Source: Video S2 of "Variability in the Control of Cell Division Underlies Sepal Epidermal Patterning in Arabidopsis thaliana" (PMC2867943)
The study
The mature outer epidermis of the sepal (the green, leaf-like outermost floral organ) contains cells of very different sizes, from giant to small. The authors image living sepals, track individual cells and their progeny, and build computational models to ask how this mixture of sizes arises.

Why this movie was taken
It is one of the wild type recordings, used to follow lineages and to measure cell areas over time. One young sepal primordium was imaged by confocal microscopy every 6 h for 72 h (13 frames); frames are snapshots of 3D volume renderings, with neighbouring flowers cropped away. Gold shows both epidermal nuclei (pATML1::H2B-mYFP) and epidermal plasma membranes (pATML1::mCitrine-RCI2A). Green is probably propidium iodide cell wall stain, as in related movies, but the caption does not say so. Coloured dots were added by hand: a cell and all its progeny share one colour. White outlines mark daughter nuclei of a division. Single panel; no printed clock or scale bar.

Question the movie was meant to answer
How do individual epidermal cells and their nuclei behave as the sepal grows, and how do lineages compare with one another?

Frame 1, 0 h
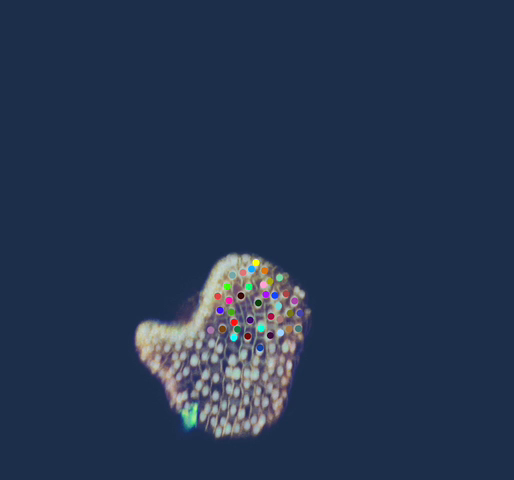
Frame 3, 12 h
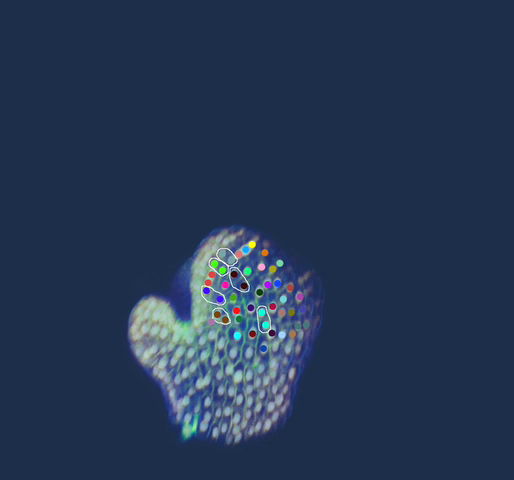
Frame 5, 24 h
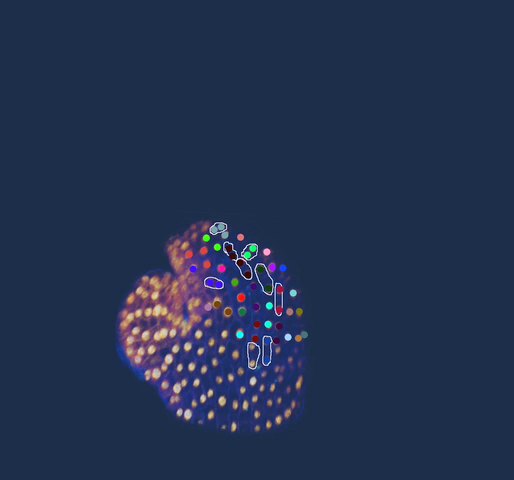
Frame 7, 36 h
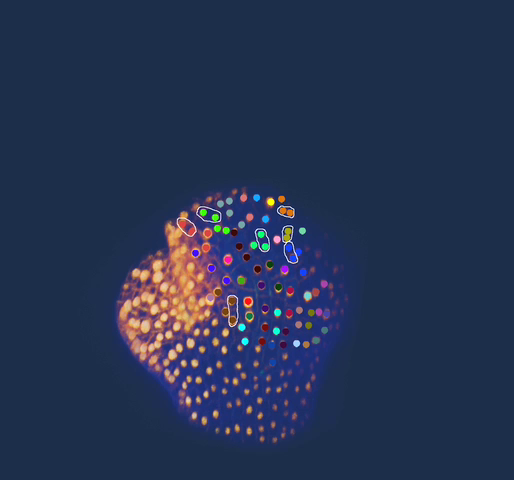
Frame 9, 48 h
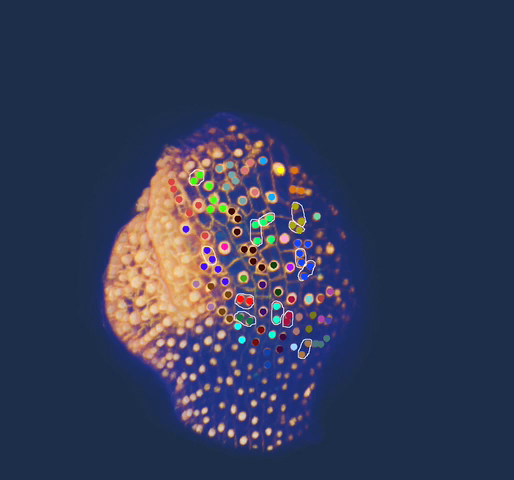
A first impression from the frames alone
Founders that divide late or never line up in lengthwise rows between fast lineages. Seen: tracing dots back to 0 h, the founder near the tip and two more that stay single to the end lie roughly one below another, leading toward two founders that appear to end with only two cells each. Nearer the cleft, two founders that stay single lie above the two that first divide at 48 h. The largest clones (up to about twelve cells) grew between and beside these rows. This qualifies my summary, which called undivided founders scattered. Inference: cells in one file are probably recent relatives, so a long cycle or early exit might be inherited from before 0 h, or a lengthwise cue such as underlying tissue might act. Chance alignment among about 40 founders is a serious alternative.

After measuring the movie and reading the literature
Slow-dividing sepal cells: two rows, only one real
In one young Arabidopsis sepal, cells that divided little resembled their lengthwise neighbours more than their sideways ones, but one of the two claimed rows crosses three cell files, and two other wild type sepals did not show the effect, though the test there was weak.

What the movies cannot settle comes first: the along-file effect is significant in 1 of 3 wild type sepals, tests in the other two had only 26-44% power, ancestry before 0 h is unseen, and inner tissue is not imaged. The cause is untested.

Sepal epidermis grows as lengthwise files, so it is fair to ask whether founders that stop dividing are grouped by file. The first reader saw two such rows in Video S2. I scored 38 founders. The clone sizes are as described: 9 of 38 never divide, and the two at the foot of the second row first divide at 48 h.

The rows fare differently. Membranes at 48-66 h show that all four founders of the row nearer the cleft lie in one file. In the row from the tip only 2 of 5, pink and purple, sit end to end. A sky-blue cell separates yellow from pink, and the two-cell founders at the foot belong to two other files, headed by clones of seven and twelve cells. They divided early, at 18-24 h, then stopped. Chains of slow founders are no longer than shuffling gives in any of three sepals.

The wider suggestion does better in this sepal. Lengthwise neighbours resemble each other more than sideways ones in clone size (0.61 after detrending, p=0.01), and first-division times agree within wall-defined files (p=0.005). One fast file by the cleft carries much of the clone-size part, and large clones are swollen by stomatal divisions (Fig S1). The other sepals give S3 0.11, p=0.42, and S1 -0.11, p=0.73; pooled p=0.14.

Is division behaviour inherited? Among 19 early-dividing founders of S2, sister subclones were somewhat more alike than random pairs: p=0.064, or p=0.024 without coral, whose tracking is unverified. That leans towards weak inheritance. Yet 9 of 19 pairs differ at least twofold, and the violet daughters are opposite: one giant cell, one clone of nine. The paper also describes divergent sisters.

The source paper models the decision as random, leaves spatial distribution untested and notes clusters. Clark et al. 2025 found giant cells randomly placed in the primordium, later clustered by surrounding divisions, with lineage inheritance left open. I favour mostly independent decisions with chance likeness in one sepal, about 65%. More sepals, scored by wall-defined file and imaged from earlier, would decide.

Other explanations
1. Division behaviour partly inherited, so file relatives resemble each other (about 20%). For: the S2 statistics; sister test in S2, 19 founders with two cells by 30 h: mean twofold difference between sister subclones 0.79 against 1.07 for random pairs, p=0.064, ICC 0.25; without coral, whose tracking I did not verify, n=18, p=0.024, ICC 0.41. Small clones and position could also make sisters alike, since pairs were shuffled across the whole sepal. Against strong inheritance: 9 of 19 sister pairs differ twofold or more, 7 of 19 are equal. The violet daughters, born by 12 h, are clearly opposite: one stays single with a giant nucleus, the other makes nine cells. The paper also describes sisters with divergent cycle times. Ancestry before 0 h is not visible, so that founders in a file are relatives is untested.

2. A lengthwise or sideways position cue (about 12%). For: a fast file by the cleft here; the left flank of S3 also holds large clones (magenta about 14, grey-green 8, mauve 8). Against: dropping the fast file does not remove the first-division effect. Inner tissue is not imaged, so this cannot be run.

3. Tracking, file-assignment or counting error (about 3%). Dots are hand-placed by the method in Fig S4, which shows another sepal; some edge founders and S1 colours are ambiguous.

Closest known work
PMC12599956 (opened, keyword passages), Clark et al. 2025, is nearest: giant cells in mature sepals and leaves are clustered more than in randomised tissue, but appear randomly placed in the primordium, and clustering arises from divisions around them; lineage inheritance is named as possible and untested. Same: spatial test of non-dividing sepal cells followed back in time. Left as new here: only the along-versus-across file comparison and the sister comparison, positive or borderline in one sepal.
PMC5333958 (opened, keyword passages), Meyer et al. 2017: ATML1 fluctuations in G2 set giant cell fate in single cells.
PMC2867943 (source, opened): random decisions, divergent sisters, clusters noted.
PMC13112286 (abstract only): commentary on Clark et al.
PMC5769632 (abstract only): clone size variability in sepals.

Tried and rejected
Automatic counting at 72 h failed for grey-green, rosy, teal and slate, whose colours match background; these were counted by eye. The longest-chain test gave no signal. Raw S1 neighbour similarity (0.36) is a tip-to-base trend (correlation -0.55) and vanishes after detrending. A check detrended p values shuffled residuals; a check shuffles founders before detrending and replaces them. S3 peaks at -30 degrees (p=0.045 uncorrected) but fails after axis search (p=0.21). About five uncertain S1 founders were left out. The automatic sister tracking gave p=0.11, ICC 0.21 but split indigo 2/0, which is impossible; corrected to 1/1 in a check. Coral 1/8 was not verified, so results are given with and without it. My first report called strong inheritance unlikely from one sister pair; the full count weakens that.

